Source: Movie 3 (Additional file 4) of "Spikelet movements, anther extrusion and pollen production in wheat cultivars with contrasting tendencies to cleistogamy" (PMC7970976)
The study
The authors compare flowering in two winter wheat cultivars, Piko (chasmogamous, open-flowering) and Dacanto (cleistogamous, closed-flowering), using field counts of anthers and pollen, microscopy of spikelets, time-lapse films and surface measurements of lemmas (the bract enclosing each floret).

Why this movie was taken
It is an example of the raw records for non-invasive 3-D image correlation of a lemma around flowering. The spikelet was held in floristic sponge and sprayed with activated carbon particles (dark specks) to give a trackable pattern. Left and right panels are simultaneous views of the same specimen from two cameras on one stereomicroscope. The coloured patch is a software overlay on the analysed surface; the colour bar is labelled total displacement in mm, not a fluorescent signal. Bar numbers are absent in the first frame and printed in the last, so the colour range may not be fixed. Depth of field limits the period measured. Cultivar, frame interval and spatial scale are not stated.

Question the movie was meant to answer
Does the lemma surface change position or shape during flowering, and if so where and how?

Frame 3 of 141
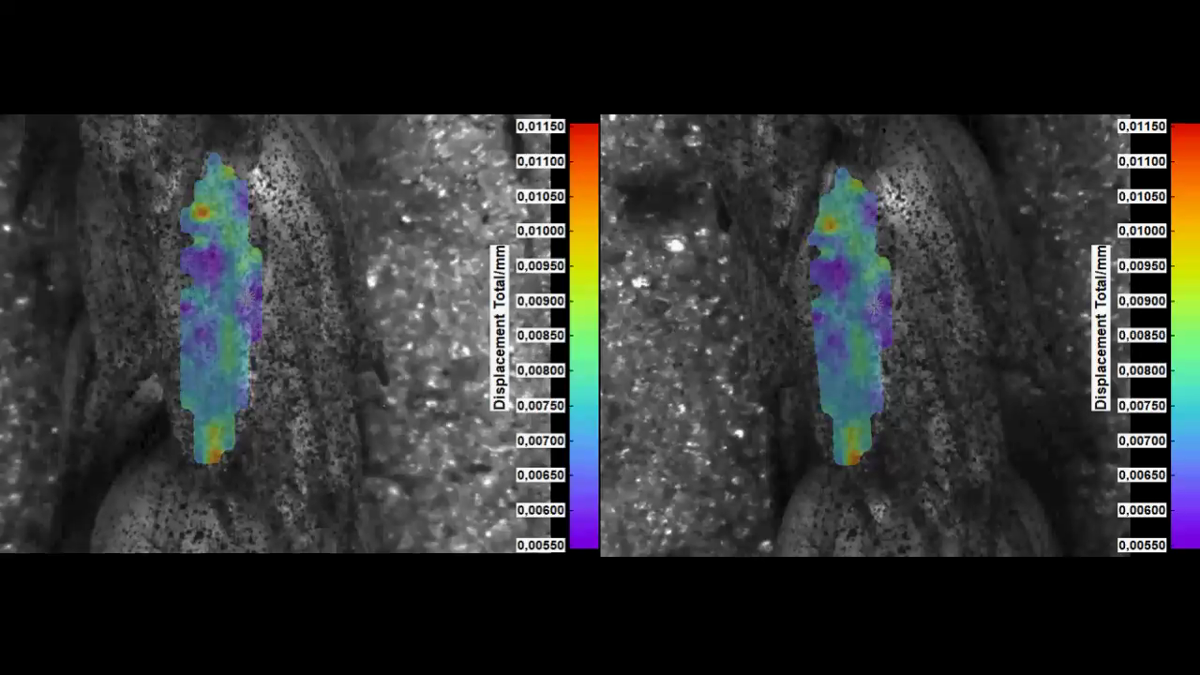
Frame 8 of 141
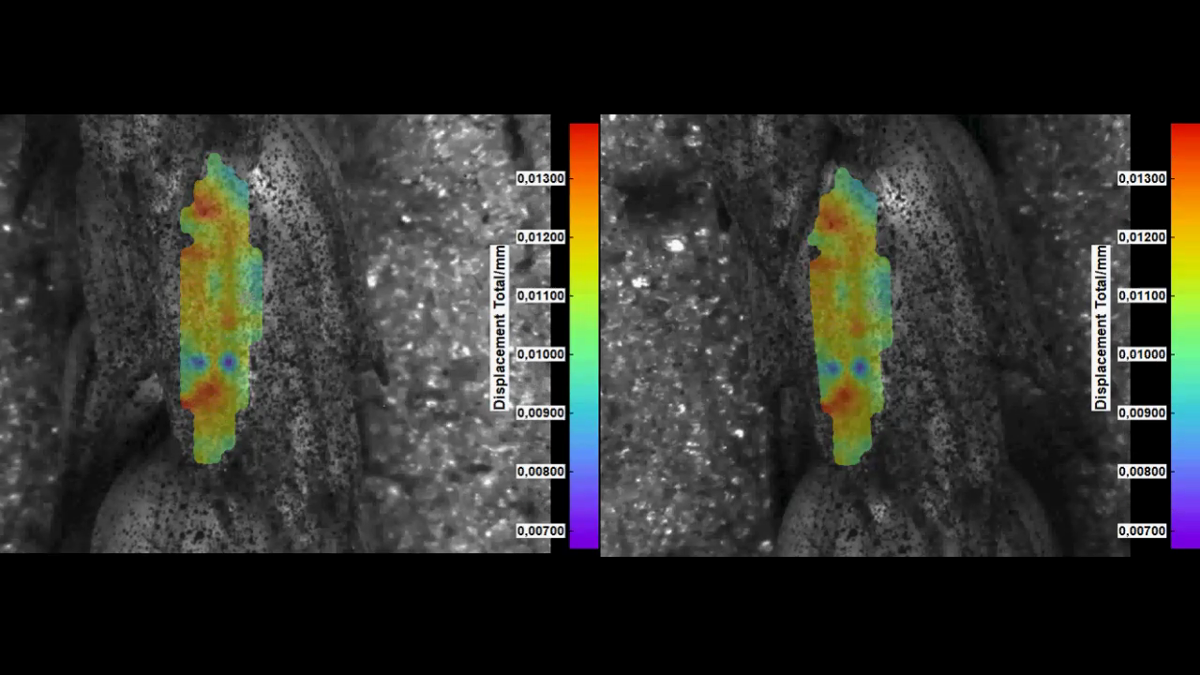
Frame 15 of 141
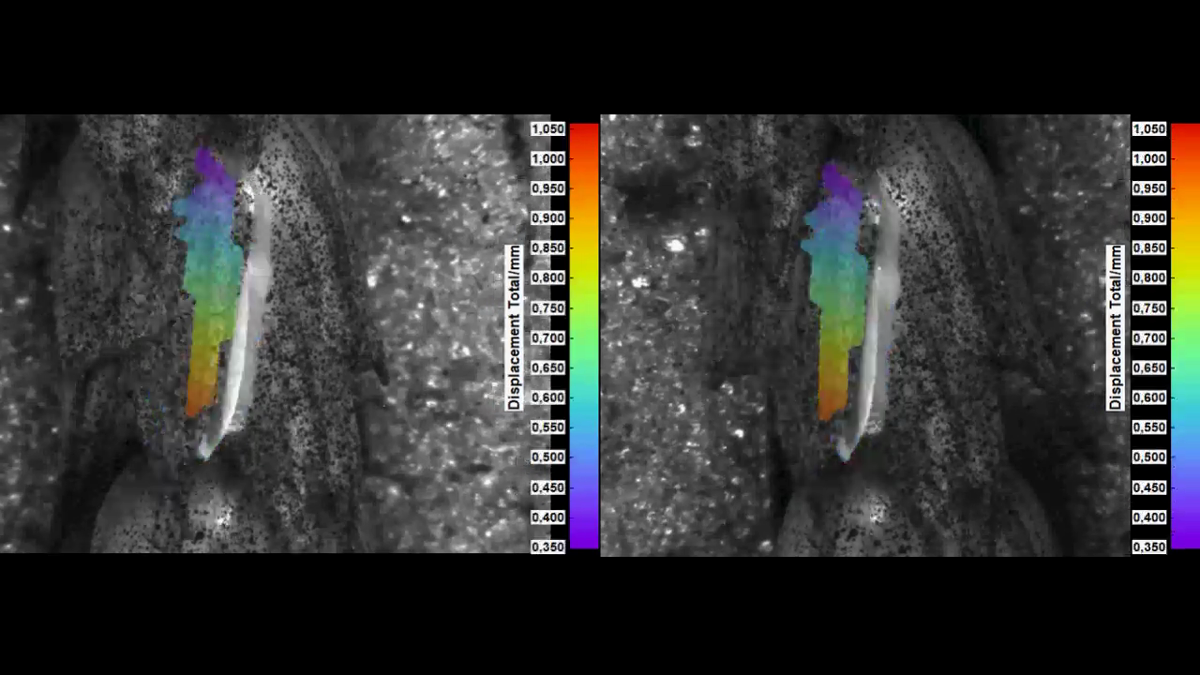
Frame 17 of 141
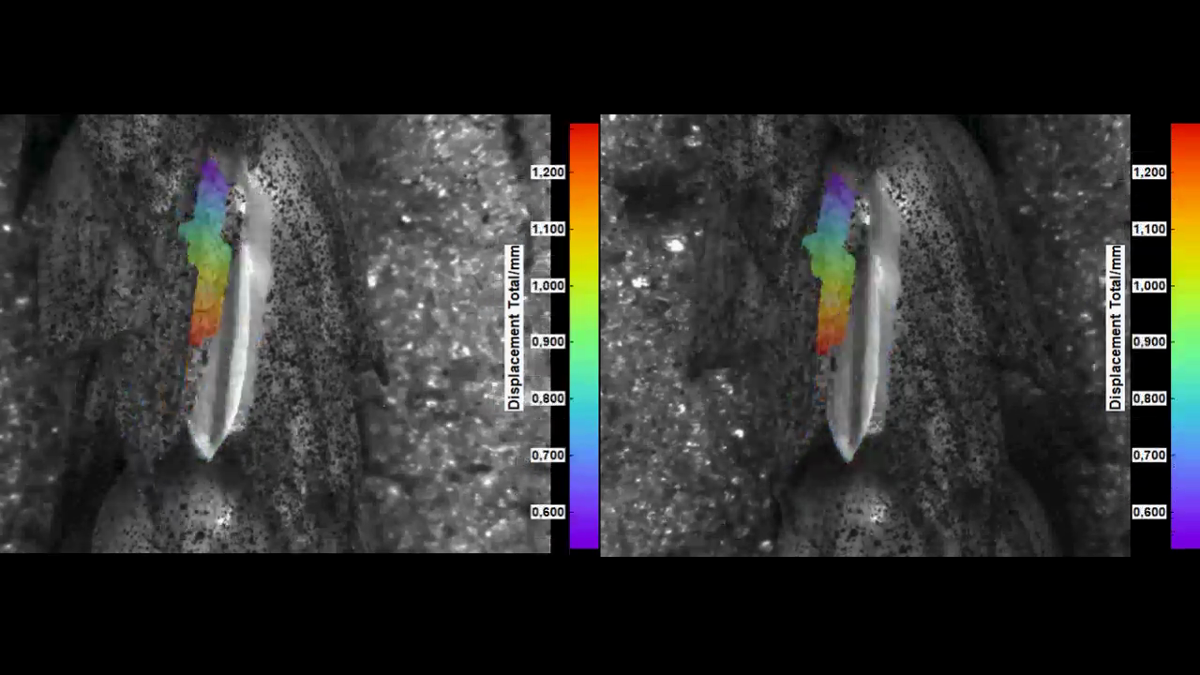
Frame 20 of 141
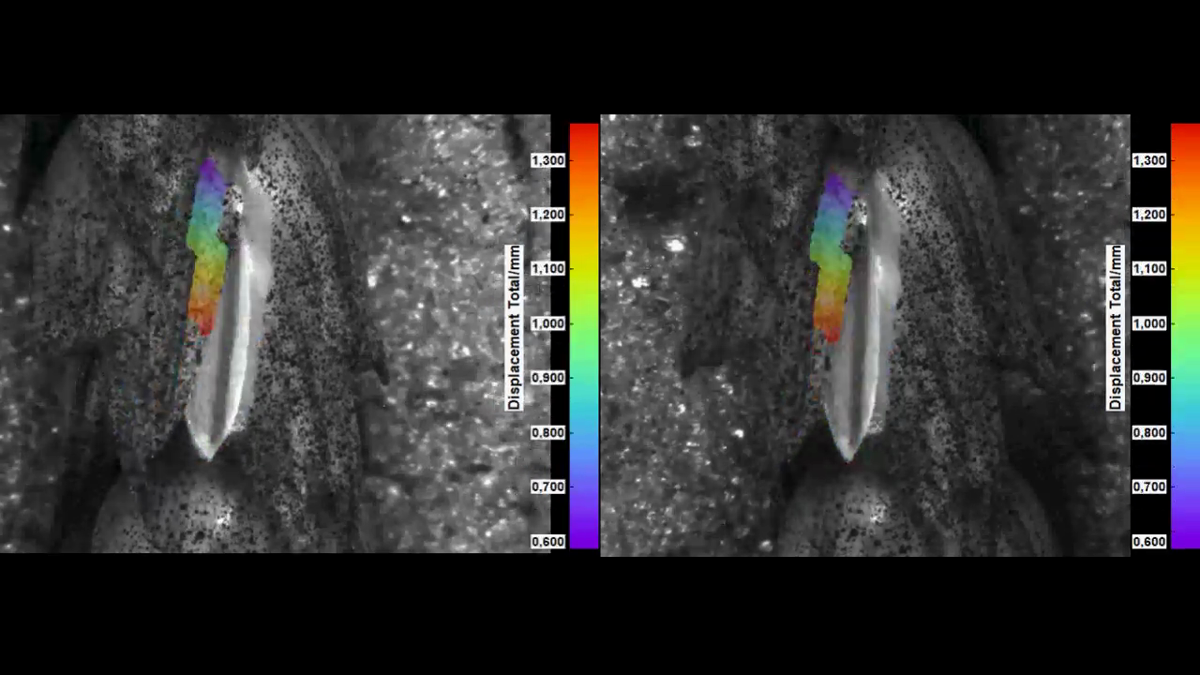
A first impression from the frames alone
The floret opens in a jump with no measurable creep beforehand, as if the bracts were latched. At frame 12 the lemma is still within about 0.012 mm of its start and has no stable base-to-tip gradient. By frame 15 it reads about 0.35-1.0 mm, and later records add progressively less. Gradual lodicule swelling against a free lemma should give a growing base-to-tip gradient before opening. Its absence at micrometre sensitivity suggests that force builds while the overlapping lemma and palea margins hold, and is then released. Such a margin latch would be a mechanical variable separate from lodicule strength, and could matter for whether florets open at all.

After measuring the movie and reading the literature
Wheat floret opens in one recorded step
In one filmed wheat flower the enclosing bract showed no clear hinge movement in its closed records and then swung about half-way open between two consecutive records, but without a clock this fits fast swelling at the flower base, or a long gap between pictures, as well as a latch that lets go.

What cannot be tested comes first: there are no timestamps, force measurements or trimmed-margin florets, so the latch is untested. The event is one opening in one floret.

A wheat floret opens when lodicules at its base swell and lever the lemma away from the palea. The first reader saw a jump without creep and inferred a margin latch. The jump is real. Because the colour bar rescales, I decoded each record on its own scale. In 4 of 4 decoded closed records there is no stable base-to-tip gradient (0 to -0.0009 mm per 100 px over the measured stretch). At frame 15 the slope is +0.236, then +0.419, peaking at +0.467 near frame 25. Half the opening appears in one record; falling to half takes roughly 13-14. The frame-15 profile is linear (r=0.99) and later motion pivots about an almost fixed basal point. The sponge is still at the jump.

Several measurements cut the other way. The tip rises 0.0011 mm relative to the centre in the last closed record, and a basal-left edge spot climbs from 0.007 to 0.0195 mm; both look like tracking noise but are not proven so. Displacement is a magnitude on an existing offset, so tip creep up to 0.005-0.008 mm could hide. Neighbouring bracts shift 0.1-0.2 px, some of it before opening.

Is a latch needed? Fig. 7 speed panels put the lemma fastest near time zero, 0.035-0.075 mm/s, so a 1 mm step needs about 13-30 s. Matching the closing phase to Fig. 7 gives only 6-18 s per record. Either this floret was faster than average or intervals were unequal; the paper gives none. The 2019 displacement curve even starts slowly. A symmetric S-curve fits poorly, so onset is sharper than finish if intervals were equal, but lodicules taking up slack before driving a long lever would do the same.

Fig. 11 appears to show this specimen as Dacanto lemma No. 2, with only a before and an after; Figs 8-10 are also two-state. Movies 1-2 are too coarse to replicate. Locking hull margins are documented in rice; I found no wheat test of them in opening. The nearest paper is the source itself, which already reports fast opening in averages.

What remains is a single-floret trace of known fast opening, with a rough limit on prior movement. Timestamped filming at one frame per second, with margins intact or trimmed, would decide: a latch predicts earlier, slower opening when trimmed.

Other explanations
Margin latch or other threshold release: about 18%. For: sharp onset, decelerating rise; paper describes lodicules as turgid already before anthesis; rice hull margins hook and interlock. Against: no force, margin or recoil evidence; rice anatomy need not apply to wheat; release by a glume or neighbour, or slack take-up, looks the same. 
Unequal recording or an omitted stretch between frames 14 and 15: about 12%. For: interval not stated; the 6-18 s versus 13-30 s mismatch; wheat opening within a long gap would look like this. Against: no step in sponge position, but weak, since it hardly moves at any time. 
Touch: about 2%. Against: sponge still, hinge-like motion, anthers then emerge and floret partly re-closes. Neighbour shifts of 0.1-0.2 px and a touch to this lemma alone are not excluded. 
Remaining 3%: unlisted. 
Display rescaling alone: excluded, decoded values change and palea is newly exposed. Correlation failure as cause of the step: excluded, both cameras show the gap; tip tracking is lost after it.

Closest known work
Nearest, opened: PMC7970976 (source). Same: fast first phase, highest speed early, in averages of 15 spikelets per cultivar per year. New here: a single-floret trace decoded through the closed-to-open transition, with an upper limit on prior movement; not a mechanism. 
PMC5853862 (opened, passages): wheat first opening is short and lodicule-driven; no onset mechanics in those passages. 
PMC4331672 (opened, passages): rice palea margins hook and lock into the lemma; structure, not opening dynamics. 
PMC9171376 (opened, passages): rice mr1 with poor interlocking has hulls prone to splitting; no kinetics. 
PMC13709628 (opened, passages): wheat AP2 mutants with suppressed lodicule swelling are cleistogamous; favours lodicule strength. 
PMC11593404 (opened; no match for hook, interlock, latch, force). 
PMC10722097 (not opened): wheat lodicule size mutants.

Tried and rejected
Display rescaling as cause: rejected by decoding. Whole-specimen knock: sponge steady, neighbours within about 0.1-0.2 px. Greyscale creep tracking: unusable, compression freezes frames 8-14. Phase correlation on left glume and lower bract after opening lost lock by tens of pixels, not used. Anther growth as clock: static highlight and saturation, not used. Exact record count: 69 apparent label changes include compression refreshes, so record counts are approximate. Earlier draft limit of 0.005 mm loosened, and 'neighbour does not move' corrected, after rechecking checks. Movies 1-2 as replicates: too coarse.

